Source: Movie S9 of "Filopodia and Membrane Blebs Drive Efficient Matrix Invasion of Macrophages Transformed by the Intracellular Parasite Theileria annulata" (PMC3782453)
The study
The authors embed bovine macrophages infected and transformed by the intracellular parasite Theileria annulata (line TaH12810) in three-dimensional matrices. They film how the cells move and change shape, and where actin and some cortex-associated proteins are located.

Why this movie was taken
It is the transmitted-light view of a TaH12810 cell in matrigel, paired with a fluorescence movie (S10) not shown here. The figure legend says the cell expresses EGFP-MAP4K4 (a kinase fused to GFP); the caption of S10 says actin-GFP instead, so the label is unsure. Single panel, grey-scale differential interference contrast (DIC), with no fluorescent marker visible; shading shows relief, not protein. No drug treatment is stated. The printed clock reads 02 min in the first usable frame and 75 min in the last. The caption states 180 min at 6 s intervals, which does not match, so rely on the clock. Many frames are repeats. Scale bar 10 µm.

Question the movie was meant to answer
How do the shape, surface and position of an infected cell in matrigel change over time?

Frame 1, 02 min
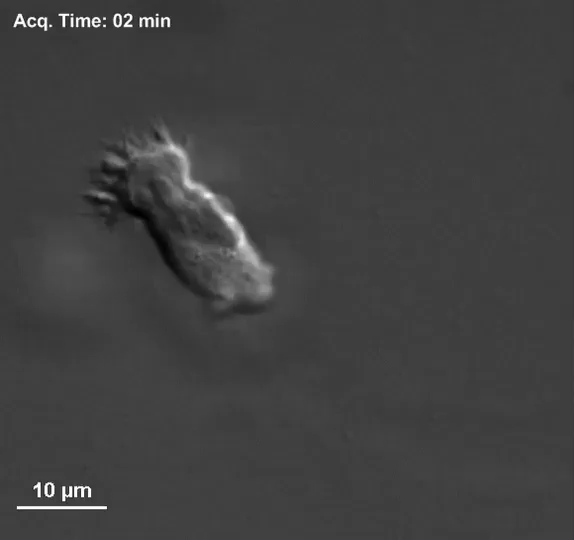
This is a bovine macrophage carrying *Theileria annulata*, a parasite whose schizont stage is known to live free in the host cytoplasm and drive its host to proliferate and disseminate like a tumour cell. Beneath the membrane lies the actomyosin cortex. In other cells moving through 3D gels, actin polymerisation pushes out filopodia or lamellipodia, while cortical contraction raises internal pressure and inflates blebs where the membrane detaches. Matrigel, a laminin-rich basement-membrane gel, offers both adhesion sites and an obstacle. The movie asks how the cell uses its surface to change shape and position here; DIC shows relief only, so neither the GFP fusion nor the parasite can be identified.

At 2 min the cell is already polarised, about 24 µm long and 8–9 µm wide. One end bears a crown of thin spikes and thicker fingers a few micrometres long, set off by a slight waist. One flank is smooth, while the other carries a low, translucent swelling just behind the waist, probably a shallow bleb. The opposite end is blunt with low lobes that may be small blebs or ruffles. The spikes are probably actin-supported, but they could be filopodia exploring at a front or retraction fibres and folded membrane at a contracting rear. A single frame cannot tell which end leads; the direction of movement should help decide.

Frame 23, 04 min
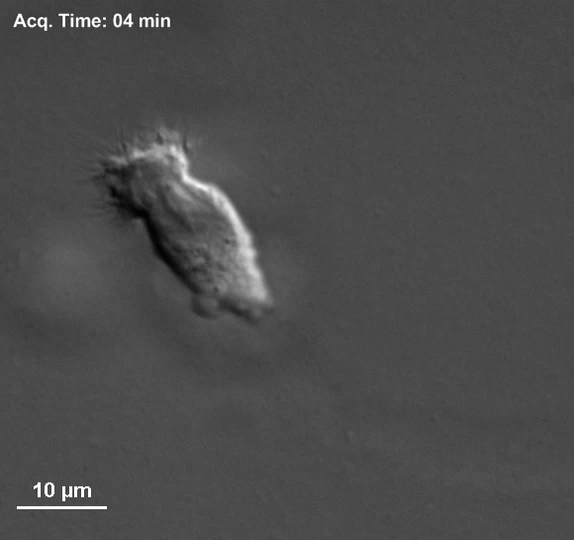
The cell keeps its polarity but not its position-changing machinery in gear: it blebs along the body and at the blunt end without travelling. A broad bulge swells from one flank and is gone again within the 03-min reading, smaller rounded bumps come and go on both flanks, and by 4 min round lobes sit at the blunt end. Rounded outlines and lifetimes under about a minute favour blebs, probably pushed out by internal pressure where cortex or its membrane attachment weakens, then pulled back as actomyosin reassembles. This supports the earlier bleb reading of both the flank swelling and the blunt-end lobes.

At the other end, the thick fingers shrink and finer spikes remain, while the waist barely shifts. That end neither advances nor lets go, so it may be anchored to the matrix or be a uropod-like rear with folded membrane. Without net movement, front and rear remain undecided.

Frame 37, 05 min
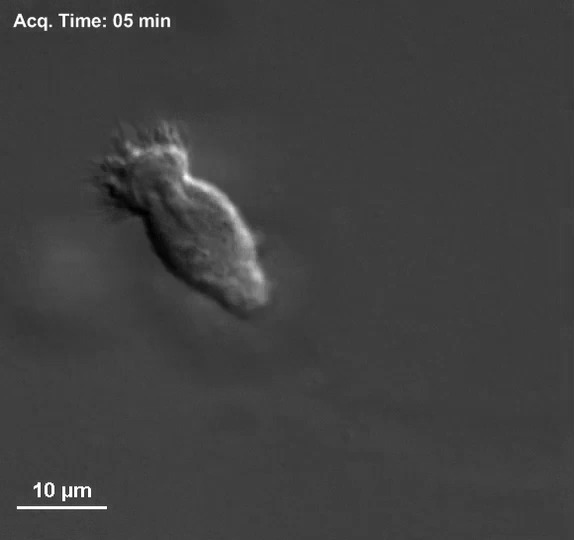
The cell keeps blebbing in place, and its two surface behaviours stay at separate ends. The lobes at the blunt end are drawn in and that end tapers. Small bumps then break out along one flank, and a round bleb about 3 µm across swells from the opposite flank and is gone again, all within the 05-min reading. Such quick reversal fits pressure-driven blebs recaptured by a rebuilt actomyosin cortex. Because they arise at shifting sites in the half away from the crown, cortex or its membrane attachment is probably weaker there, or contraction stronger.

The crown is remodelling too: thicker fingers, several micrometres long, return among the spikes while its base and the waist hold position. This regrowth weakens the idea of passive retraction fibres and favours active actin-based protrusion, though refolding membrane remains possible. Neither activity yields net travel, perhaps because blebs collapse before gaining a grip on the matrix. Which end leads is still undecided.

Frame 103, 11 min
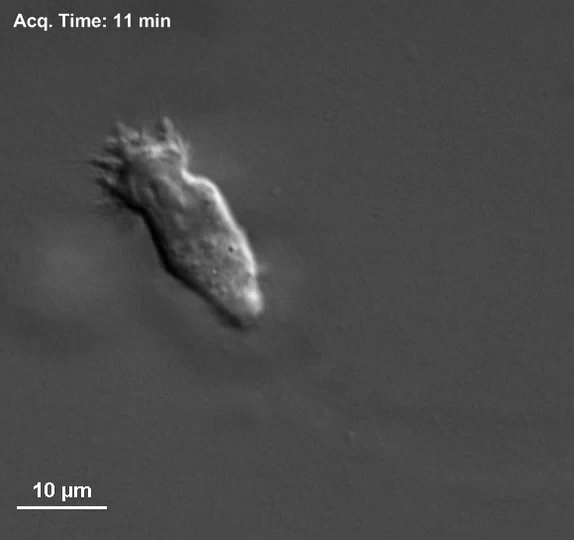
The cell is still blebbing without migrating, and its flank blebs give the clearest hint yet of the mechanism. At 08 min a broad blister, roughly 6 µm long and 2 µm high, stands off the flank just behind the waist, with a line beneath it that continues the former cell edge. That line is probably the old cortex left behind as pressure-driven cytosol lifted the membrane away, though an overlapping membrane fold could look similar. The flank is smooth again within about a minute, consistent with a new actomyosin cortex having pulled the membrane back, but at 09 min a second blister with an inner line rises at almost the same place and is also gone within a quarter of a minute. Between them, round blebs about 2–3 µm across come and go on the opposite flank. Because blisters form so near the crown, my earlier idea that blebbing is confined to the far half was too narrow, and their return to one site suggests cortex that fails repeatedly there.

The blunt end throws out irregular lobes at 06 min and is more tapered by 09–11 min, with no lasting advance. The crown's fingers keep remodelling while its base stays put, so that end is probably anchored, and the leading end remains undecided.

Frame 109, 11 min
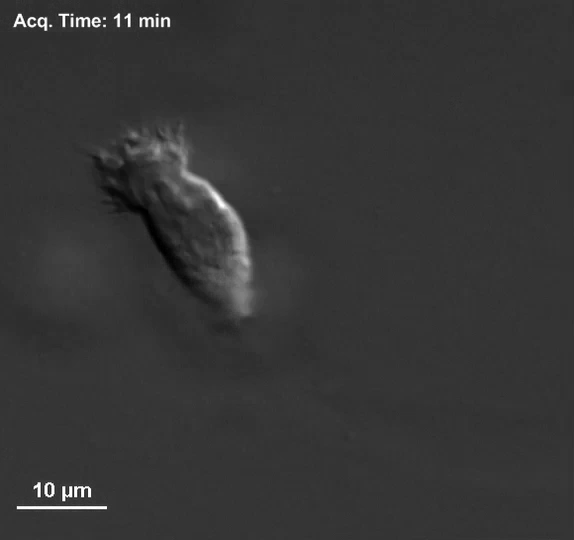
The cell draws in its blunt end a little while another short-lived bleb swells and disappears, all within the 11-min reading. A rounded bump, roughly 2–3 µm long, rises midway along the flank and the cell edge beside it becomes irregular. That edge then settles into one smooth, slightly convex curve. Pressure probably lifted the membrane there before new cortex recaptured it, although the bump may partly have spread along the flank rather than been fully pulled back.

The blunt tip shortens by about 1–1.5 µm and the angular opposite flank straightens, consistent with cortical contraction in the rear half of the body relative to the crown. The tip also blurs, so some of the apparent shortening could be tilt out of focus.

At the crown, the longest fingers give way to shorter, finer spikes and one small looped fold, as expected if actin supports turn over. Its base and the waist hold still, so this end still looks anchored and no leading end has emerged.

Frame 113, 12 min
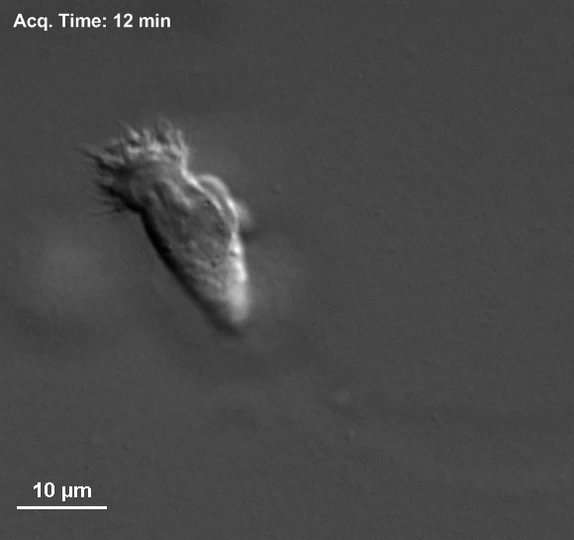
The cell again blebs from the flank just behind the waist, close to where the 08- and 09-min blisters rose and fell. The new bleb is roughly 7 µm long and 2 µm high, and a line inside it runs near, or slightly inside, the former cell edge. This third event at one site supports detachment of membrane from an older cortex that fails repeatedly there, although overlapping folds remain possible. A second, blurred bump beside it suggests blebbing also outside the focal plane.

Below the bleb, the flank draws in slightly while the blunt end becomes a narrower, smoother cone and reaches about 1–2 µm farther. Contraction there may be driving cytosol into both, but tilt could account for some of the lengthening. The earlier tip shortening was therefore not lasting retraction.

The crown swaps its looped fold for slender spikes while its base and the waist stay put, so the cell still has no net travel.

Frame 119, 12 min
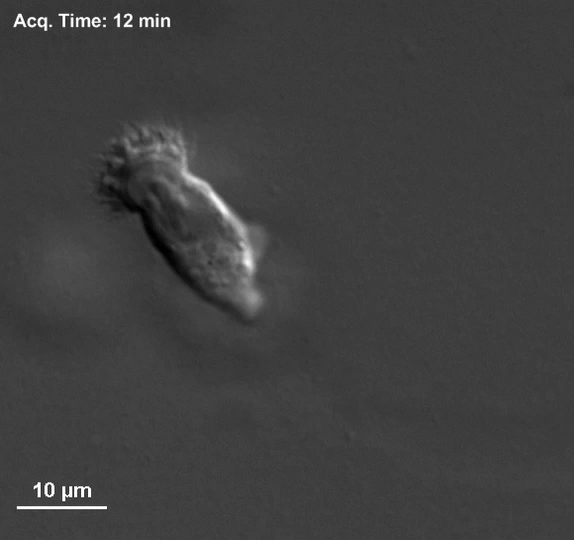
The cell has resolved the flank bleb in two ways at once. Near the waist the membrane is drawn back about 1–2 µm, as expected if a new actomyosin cortex recaptured it. Farther along, the inner line vanishes while the flank first stays close to the bleb's outer edge, with granular cytoplasm reaching up to it. The old cortex there probably came apart and let cytoplasm refill the space, so my earlier picture of blebs simply being pulled back was too narrow. That stretch then flattens too, and a new blurred bump, probably a bleb partly out of focus, stands off the flank nearer the blunt end.

The blunt end swings about 2 µm toward the blebbing flank as the opposite flank bows outward, at nearly constant length. Uneven contraction of the cortex could bend the body this way.

The crown's longest projections shorten, although a small focus shift may exaggerate this; its base and the waist hold. The cell therefore bends without travelling.

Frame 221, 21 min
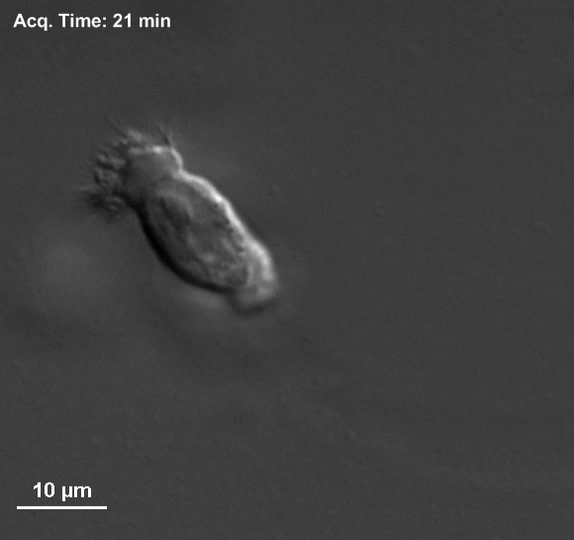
The cell keeps cycling through cortical blebs without leaving its place, and contraction now bends it as well. By 14 min the flank opposite the earlier blister has pushed out into a broad shoulder. As that is drawn in, small round blebs up to about 2 µm across pop out from the same stretch at 15, 16 and 17 min, and a shoulder returns at 18 min, so this cortex also yields repeatedly. At 17 min the blunt pole draws out into a smooth cone and swings about 2–3 µm toward the blister flank, then swings back by 19–20 min, as uneven contraction of the two flanks could produce. Lobes at the blunt end at 18–19 min give way to a smooth hood at 21 min, about 3 µm deep, with a curved line beneath that continues the body outline. That line is probably older cortex left behind as pressure lifted the membrane, though a membrane fold remains possible.

Behind the waist, a smooth curved boundary sharpens at 19–21 min. It may be the nuclear edge, with an organelle-poor neck in front, although a focus shift could have revealed it. The crown thins on one side to a few slender spikes while fingers stay clustered on the other and reach 1–2 µm farther. The waist holds, still suggesting an anchor; no end leads.

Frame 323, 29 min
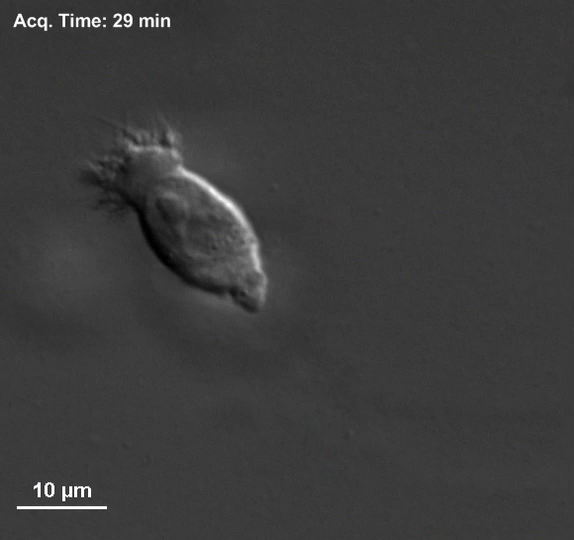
The cell keeps its blebbing focused on the blunt pole, inflating and drawing in that end without moving its body. The 21-min hood narrows to a smooth, granule-poor tip at 22 min, and granular cytoplasm extends farther into the taper by 23 min, probably as older cortex beneath gives way. A stubby knob stands there at 25 min, the end broadens with an uneven flank at 26–28 min, and by 29 min only a small, creased knob remains. Creasing would fit actomyosin pulling in a bleb faster than its spare membrane can be smoothed away, although small new blebs could look similar. The tip ends almost where it began, so these cycles do not build into an advance.

The curved boundary behind the waist and the clear neck persist throughout, so a brief focus shift is now a weaker explanation; the boundary may be the nuclear edge, but this remains unproven. The crown exchanges thick, knobby fingers for a fuller row of spikes at 29 min on a fixed base, still consistent with anchorage there.

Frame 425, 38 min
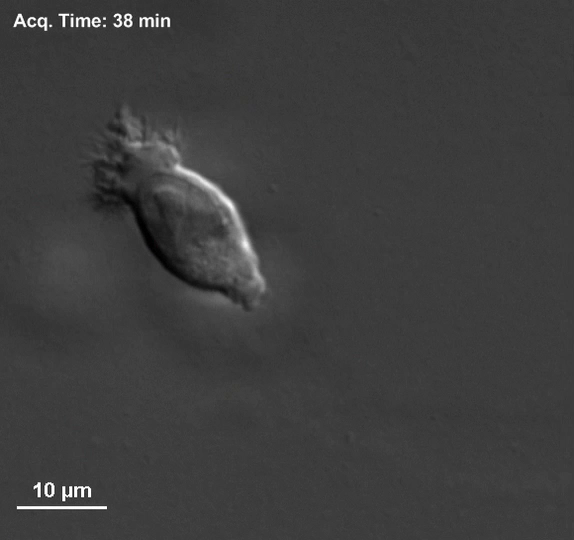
The cell shifts from a few large blebs to many small surface bumps, and still stays in place. At 31 min small bumps stud both flanks. A broader, blurred bulge at 32 min, near the blunt end, merges into a smooth, full contour by 33 min. At 35 min both flanks and the tip are scalloped, then the tip narrows to a cone at 36 min and returns to a creased knob at 38 min. Scalloping soon after a smooth, filled state fits actomyosin contraction gathering slack membrane, though many tiny blebs would look similar.

Within the body, granular cytoplasm becomes more clearly confined to the blunt half, while a smooth compartment with an internal ridge occupies the half nearer the crown. This could be a folded nucleus excluding organelles, but focus may contribute and the schizont cannot be identified.

The crown gathers into a thick, knobby cluster reaching about 4–5 µm from its base at 38 min. Its base and the waist hold, so this protrusion still does not pull the body forward.

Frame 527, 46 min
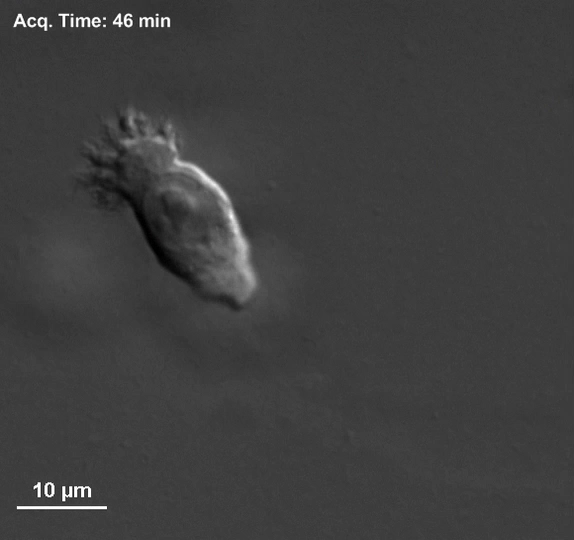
The cell runs through another inflation and contraction cycle at its blunt pole while its front half begins to creep crown-first. The creased knob of 38 min smooths into a full, rounded end by 40 min. At 42 min a lobe about 3 µm across bulges there behind a slight constriction, and by 43 min the end is ragged and angular. This order, filled then creased, strengthens the idea that contracting actomyosin gathers slack membrane as a bleb is drawn in, though the small bumps at 43–45 min could include new blebs. By 46 min the pole is smoother again, its tip only about 1 µm to one side of its 38-min position.

The crown's thick cluster opens into separate, splayed fingers, with single thin spikes reaching out at 40 and 45 min, probably filopodia built and dismantled by actin turnover. Its base and the waist move outward by about 0.5–0.7 µm while small marks elsewhere in the field shift only about 0.1 µm, so the crown may grip the gel without being fixed in place. The smooth compartment behind the waist keeps its curved edge while its inner ridges change, perhaps a deforming or turning nucleus, or a focus shift.

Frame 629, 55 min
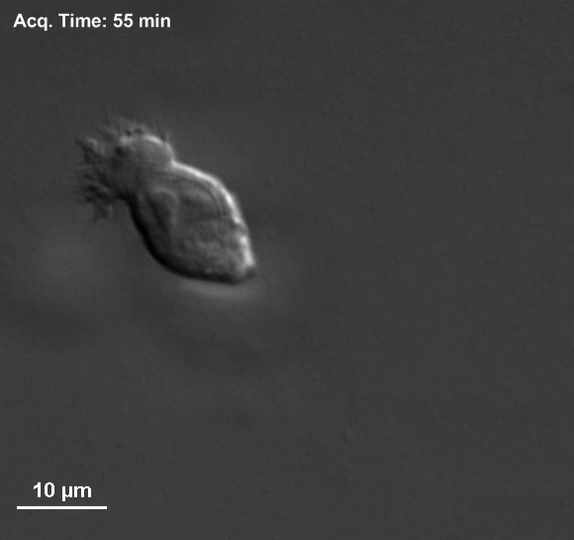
The cell contracts and re-bulges its blunt pole, and ends this interval as a shorter, stouter body. From 48 to 50 min, lobes swell on the flank just before the tip, leaving a shoulder where the bulging stretch begins. That edge is scalloped at 52 min, a rounded bleb about 3 µm across stands there at 53 min, and by 55 min it has gone, leaving a creased flank. Repeated yielding at one site suggests weak cortex there, with actomyosin probably recapturing the membrane each time. The tip finishes roughly 2 µm nearer the crown and swung toward the blebbing flank, consistent with uneven contraction, although tilt could contribute.

Inside the smooth compartment, angular ridges sharpen and persist from 52 min, as a nucleus folded by the shortening body might show; a focus change remains possible.

The crown trades thick fingers at its far edge for fine spikes while keeping a clustered side. Its base and the waist edge outward by about another 0.5 µm, of which about 0.3 µm is shared by marks in the surrounding field. The pole is therefore drawn up toward a crown that advances very slowly, if at all.

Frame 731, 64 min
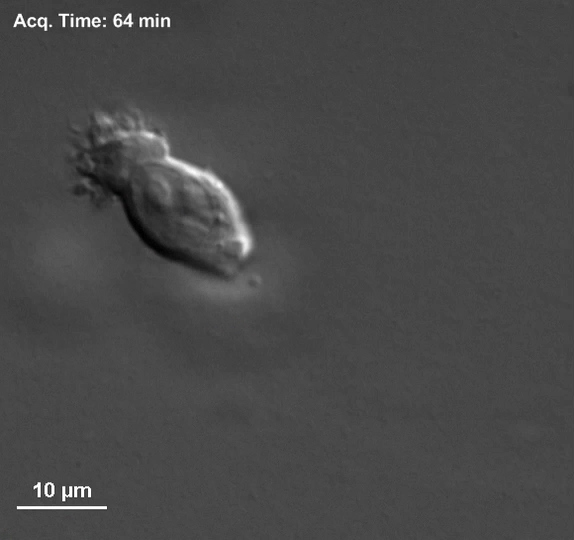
The cell runs another cycle of filling and contraction. Its ragged blunt pole becomes round and smooth at 57 min, then narrows at 59–60 min as small bumps appear. By 62 min both flanks are scalloped, with a lobe about 2 µm wide midway along one, and by 64 min they are smooth again. This fits contracting actomyosin gathering slack membrane that returning pressure then unfolds, though some bumps may be new blebs.

A knob at the corner of the pole at 55–56 min may be the source of a speck about 1 µm across that stands clear of the tip at 57 min. The speck lies about 1.5 µm closer to the crown at 62 min and about 0.8 µm back outward at 64 min, so it is mobile: probably membrane on a slack tether, or material in gel that the cell pulls on.

The angular ridges give way to a rounded outline enclosing a small round body, possibly nucleus and nucleolus; this weakens the fixed-fold idea, but focus could contribute.

The crown exchanges slender spikes, up to about 4 µm at 57 min, for knobby stubs. Its base and the waist move outward by about 0.7–0.9 µm, but marks in the gel near the cell shift about 0.5 µm the same way, so much of this is shared with the surroundings.

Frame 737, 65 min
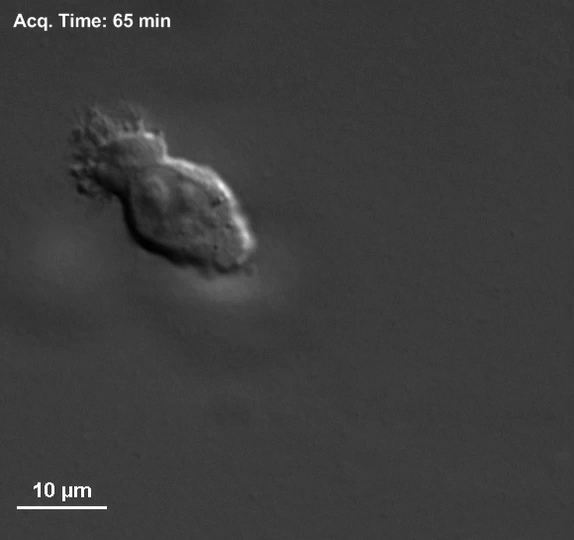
The cell starts another bleb cycle within about a minute, and its contour goes from smooth to bumpy and uneven without the body moving. Low bulges first rise on both flanks, one beyond the rounded nucleus-like outline and one opposite it. By 65 min the first has flattened, small ruffles edge the other flank near the tip, and the blunt end has become a broad, rounded lobe about 4 µm across with few granules. Contraction probably raised pressure and let weak cortex yield at the flanks before the pole filled, though a focus shift may exaggerate the lobe.

The speck beyond the tip now sits about 1 µm closer, almost touching the cell. Another quick shift fits a thin, slack tether to the cell, unless this is a different bump.

The small round body inside the outline persists, favouring a real internal structure such as a nucleolus. The crown's stubs loosen into finer, separate spikes on a nearly fixed base, so anchorage there remains plausible.

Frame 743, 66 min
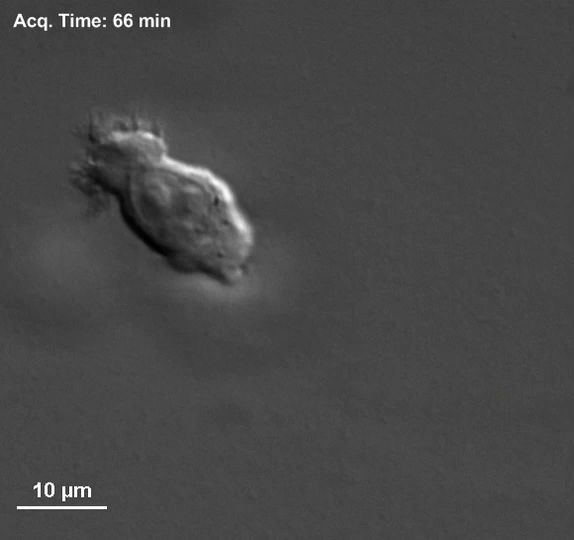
The cell draws in one flank and then pushes out a small knob at its blunt pole, so contraction and protrusion again reshape it without carrying it forward. The broad lobe of 65 min first flattens into an oblique edge while a low bulge stands on the adjacent flank. By 66 min the flank beside the nucleus-like outline has straightened inward by about 1 µm, and a narrow knob reaches about 1–1.5 µm beyond the former tip. Flank contraction probably drove cytosol into weak cortex at the pole. A dark granule shifts about 1 µm tipward, which would fit such flow, though tilt could contribute.

The speck stands clear of the tip, then lies back beside the knob. This reversible movement favours tethered membrane over a fixed matrix deposit, although a nearby bump could be mistaken for it.

The crown's fingers separate into two clusters with finer, fainter spikes, while its base and the waist hold, still consistent with anchorage.

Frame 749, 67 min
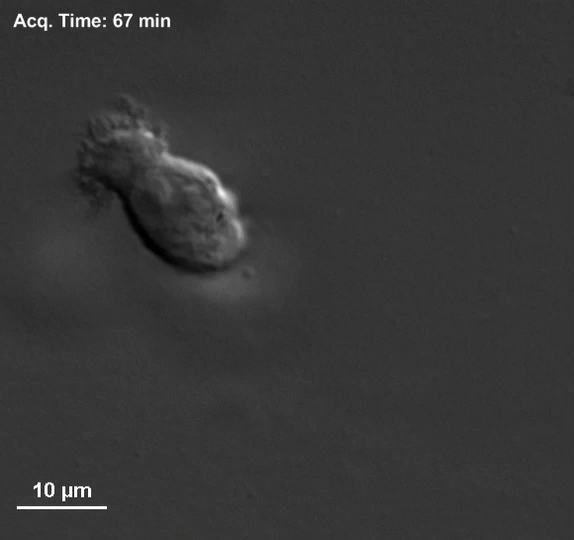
The cell pulls in its blunt pole and rounds up, ending the interval about 2 µm shorter without travelling. The knob of 66 min disappears first and the flank beside it swells into a smooth curve, while a short lobe pushes out on the opposite side of the pole. By 67 min that lobe is drawn back too, leaving a rounded end and a creased, notched flank. Cortical contraction probably squeezed cytosol from one weak site to another before actomyosin recaptured the second bleb. A dark granule lies about 1.5 µm nearer the pole, which would fit internal flow, although tilt or focus could contribute.

The speck shifts by well under 1 µm as the cell edge recedes, leaving a gap of about 1 µm. It therefore does not follow the membrane step for step, which fits a slack tether or loose material in the gel better than a part of the pole itself.

The crown exchanges separate spikes for knobby fingers, one cluster reaching about 2 µm farther outward, while its base and the waist hold.

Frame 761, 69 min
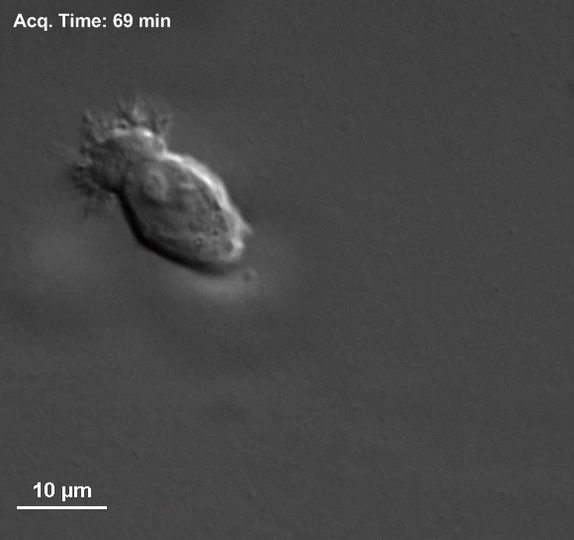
The cell fills one side of its blunt pole, then draws it in and leaves it creased, again without travelling. Beside the notched flank, a smooth, granule-poor lobe about 3 µm across swells first. The notch then fills into a continuous curve, as if cytosol spread along weak cortex. By 68 min the lobe shrinks and a new notch cuts the pole. At 69 min the end is narrower, with a pointed fold on its flank and granules close to the tip. This order again fits actomyosin gathering slack membrane during bleb retraction. A thin rim along the same flank could be a shallow new bleb or overlapping membrane.

The speck hops more than 1 µm outward as the lobe swells, comes back to touch the cell edge as the notch fills, and stands clear again at 69 min. Marks elsewhere in the field hold still, so these are real excursions of a loose or tethered particle, not of one fixed in the gel. The small round body near the waist persists, though sharper focus may explain its clarity.

The crown's knobby fingers splay into thinner spikes, one faint spike reaching about 3–4 µm, probably through actin turnover. Its base and the waist hold.

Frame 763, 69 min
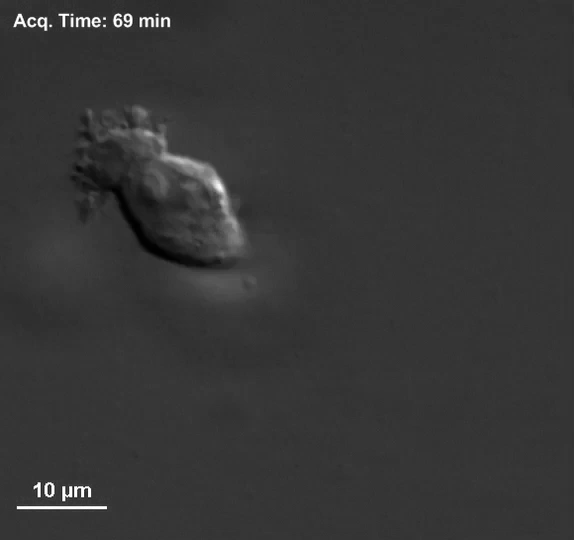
The cell gathers the shallow swelling along its flank into one shoulder and tightens the membrane at its blunt pole, again without travelling. The thin rim of 69 min has widened nearer the waist, standing about 1 µm farther out as a smooth, granule-poor bulge with an inner line still running beneath part of it. This favours a shallow bleb over the overlapping membrane I also considered, as if cytosol spread under membrane lifted from older cortex. The flank closer to the pole draws in by up to about 1 µm and its pointed fold disappears, so contraction there may have fed the shoulder, though softer detail could hide a small fold.

The speck moves about 0.8 µm outward just as the cell edge draws in. It is therefore not pulled along by the pole at this moment, which any tether would have to be slack enough to allow.

The crown's fine spikes, including the faint long one, give way to short, knobby stubs and a looped fold. Actin supports have probably been dismantled, although focus and lost fine detail may exaggerate this. Its base and the waist hold, so anchorage remains plausible.

